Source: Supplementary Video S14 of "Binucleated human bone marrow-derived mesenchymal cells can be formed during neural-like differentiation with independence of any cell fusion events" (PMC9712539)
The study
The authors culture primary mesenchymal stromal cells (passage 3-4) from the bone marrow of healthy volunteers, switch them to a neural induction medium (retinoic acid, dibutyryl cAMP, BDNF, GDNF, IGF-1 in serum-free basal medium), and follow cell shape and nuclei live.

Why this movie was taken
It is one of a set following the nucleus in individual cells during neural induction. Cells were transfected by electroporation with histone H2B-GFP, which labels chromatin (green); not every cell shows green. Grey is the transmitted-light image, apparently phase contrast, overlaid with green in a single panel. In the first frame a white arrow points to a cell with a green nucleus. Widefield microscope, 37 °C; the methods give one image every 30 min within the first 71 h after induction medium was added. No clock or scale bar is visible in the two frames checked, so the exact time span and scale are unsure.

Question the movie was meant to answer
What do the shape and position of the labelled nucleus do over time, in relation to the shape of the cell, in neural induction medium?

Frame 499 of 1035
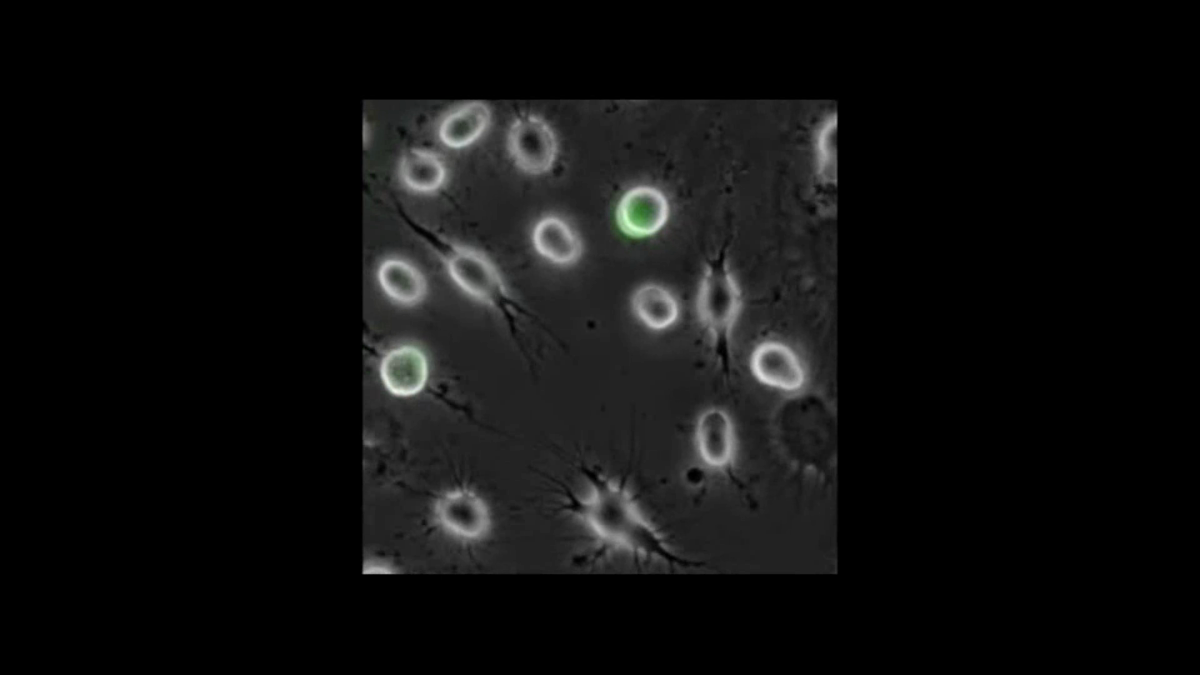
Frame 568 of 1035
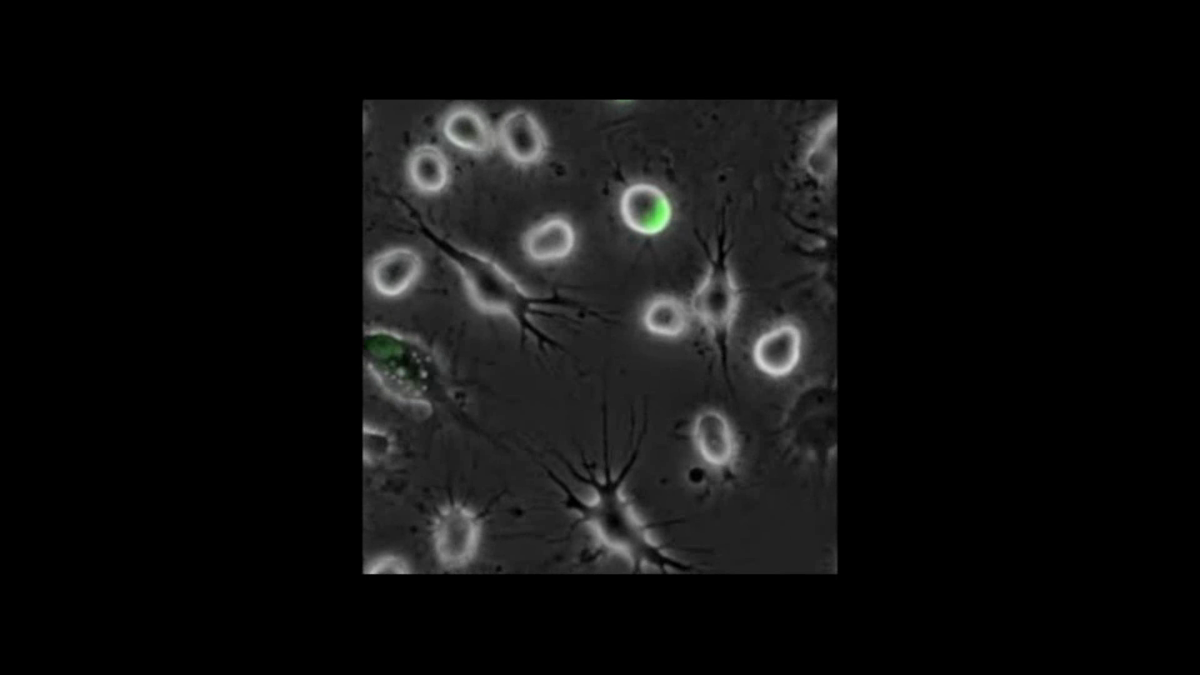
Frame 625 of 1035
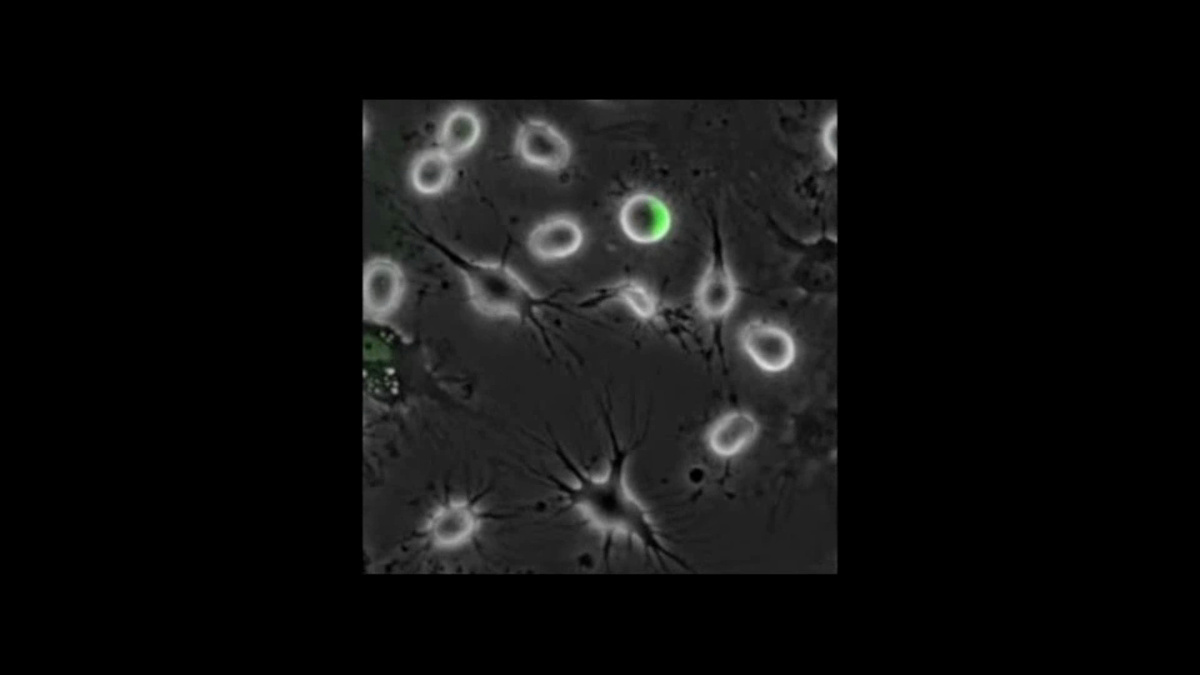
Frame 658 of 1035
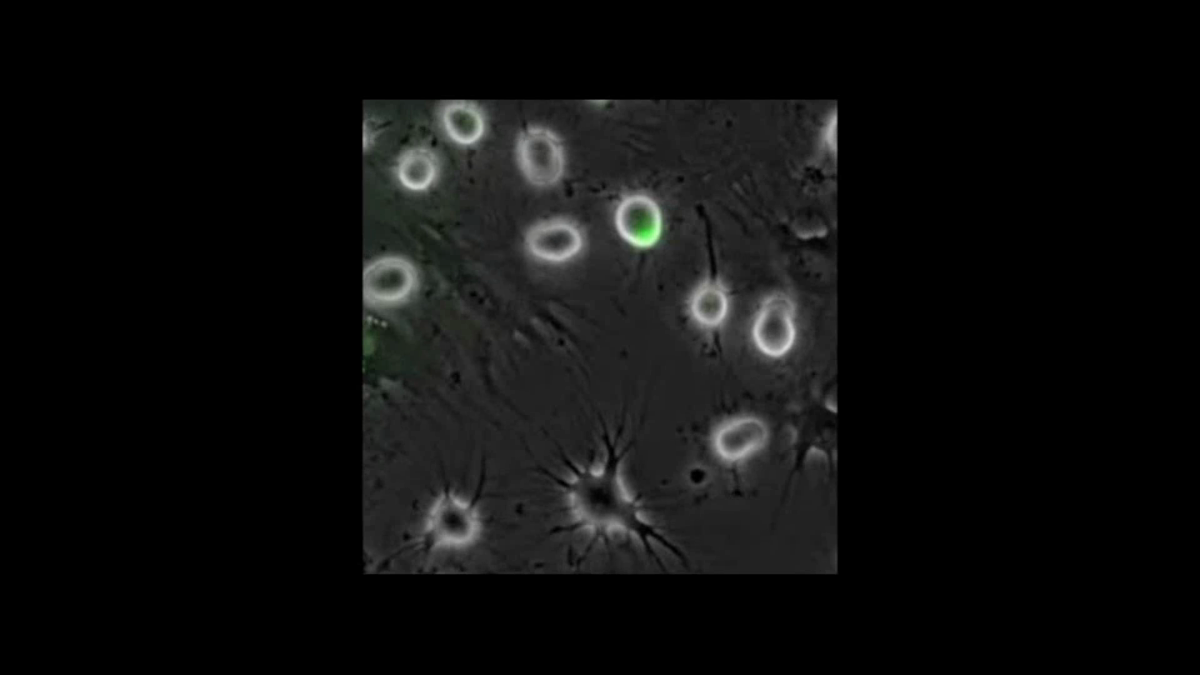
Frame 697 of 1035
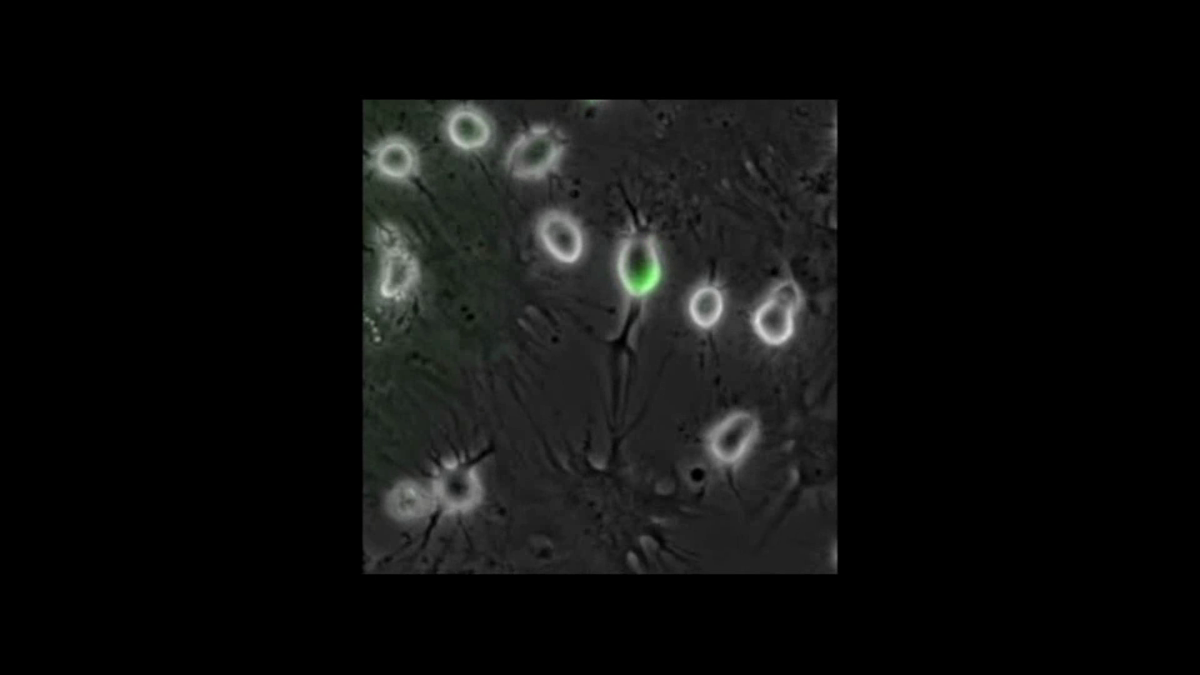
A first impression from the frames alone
A ring of short radial spikes repeatedly precedes exit from the round state, often by abrupt flattening. Seen: smooth round cells become ringed with fine spikes before changing state. The edge fluorescent cell is spiked at 561 and flat at 568. The former star cell is spiked from 472 and flattens around 708. An upper cell is spiked or ragged from 499-767 and flat at 797. The lobed round cell is spiked at 885 and flat by 915. The labelled cell has fine strands at 568-658 and branches at 679. The small central cell takes a different route: it shrinks, then collapses at 620. The notes describe these events one by one but do not name a shared intermediate. Inference: re-adhesion may build up as filopodia or retraction-fibre-like contacts until a threshold, after which the cell either flattens or branches. That would make the spiked state a branch point between two outcomes.

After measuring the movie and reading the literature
Rounded stem cells often turn spiky before flattening
In four movies, all 10 scored rounded human bone marrow stromal cells that flattened had a ragged, spiky rim for 1.5 to 9.5 hours beforehand, but only 6 of 33 spiky episodes were scored as ending in flattening and 13 became smooth again, so the spikes raise the odds of flattening without committing the cell.

In neural induction medium these stromal cells round up, stay bright and smooth for many hours, and some later flatten again. The first reader proposed that a ring of spikes comes before leaving the round state and marks a branch point between flattening and branching.

Tests first. Live actin or adhesion imaging, perturbation, an uninduced control and blind scoring could not be done here, so the mechanism is untested. The branch-point idea rests on one branching cell, and that cell went against it.

What is seen: I scored rim raggedness relative to the halo, after two measures missed spikes visible by eye. All 10 scored non-edge cells that flattened, over S14, S5, S15 and S16, were ragged beforehand, for 1.5 to 9.5 h. An S14 edge cell gave only about 1 h, and one unscored S16 cell was smooth shortly before spreading. Flattening within 4 h followed 65 of 778 spiked cell-images and 11 of 1379 smooth ones; without the last two images before exit it was 46/785 against 12/1354. The cell about to flatten was nearly always the most ragged present 1-2 h before (mean rank 0.97 and 0.96), less so at 3 and 5 h (0.84, 0.79).

What speaks against: most spiked cell-images (713 of 778) led to no flattening within 4 h. Of 33 spiked episodes, 6 were tagged as flattening, 13 became smooth again and 14 ended otherwise. The labelled S14 cell was smooth until its neurites appeared, contrary to the reported strands at 568-658. Spikes are not a mark against death: one S14 cell died after a spiked phase, while five scored deaths had low or borderline rims. So this is a reversible risk state for flattening, not a commitment.

The simplest explanation is ordinary re-spreading: the body lowers, thin processes show around the rim, then a sheet spreads. Halo dimming goes with the spikes, so part may be optical unmasking, although dimming alone predicts flattening less well. Some spikes may be retraction fibres, but several cells gained them after smooth hours.

Source Fig 3 already marks the stage 'switching lineages' in both directions. Figs 1-3 were viewed; Figs 4-8 and the supplementary images, including S6, were not, only legends. Filopodia before sheet spreading is known in platelets on collagen IV and seeded fibroblasts. What is left is modest: the hours-long lead, its odds and its reversals in these four movies.

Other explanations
1. Optical: a bright halo hides processes that are always there (about 15% as the whole explanation; likely contributes). For: dimming correlation, and near-perfect separation of the hand-labelled cells by halo brightness alone. Against: smooth cells also lack structure 5-14 px out from the halo peak (AUC 0.93-0.97); dimming predicts exit less well, and in 2 of 10 exits the dimming criterion was not met just before exit. Not excluded.
2. Retraction fibres left from rounding (about 5% as the whole). For: the bottom-left S14 cell was stellate, rounded and stayed spiked; the index is also high during initial rounding. Against: several cells were smooth for hours and then gained spikes (S14 lobed cell, S5 tracks 13 and 22, S15 labelled cell).
3. A committed branch point between flattening and neurites (about 5%). Against: 13 of 33 reversals, long-lived spiked round cells, and the smooth start of the one branching cell.
4. Sampling: a change slower than 30 min shows an in-between image. Fits the edge cell and S16 track 66 (about 1 h), not leads of 2.5-9.5 h.

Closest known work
Nearest: PMC9712539 (source, opened); Fig 3 shows the same stage as 'switching lineages'. What is left: that rim spikes come hours ahead, their odds, and their reversals. PMC7281675 (passages opened): platelets on collagen IV extend filopodia and then spread by lamellipodia; same order and coating protein, different cell. PMC4167701 (passages opened): filopodia make the first contacts before seeded fibroblasts spread; not cells rounded for days. PMC8187441 (same group 2021, opened in parts): 'highly irregular forms' on the way into round cells, then neurites; no spikes before flattening in the parts read. PMC10848534 (same group 2024, passages opened): nucleus-generated protrusions of round cells, almost devoid of actin; a different structure. PMC2639383 and PMC2581916 (abstract openings only): filopodia and phases in spreading cells.

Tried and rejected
Annulus variance and a ridge-filter spike count missed spikes seen by eye. S1 was segmented at reduced scale but rims are not resolved. A shared route to flattening and neurites: rejected on one branching cell. My earlier claim that spikes separate flattening from death: withdrawn, because S14 track 54 died after spikes and two of five low-rim deaths sat at the cut-off. Splicing and drift do not explain the result: images are evenly held in S14 and sampled shifts were at most 2 px. Exits were curated by eye; edge cells and some other spreading cells (S16 tracks 66 and 34, S15 tracks 21 and 39, bipolar cells) are not among the 10.

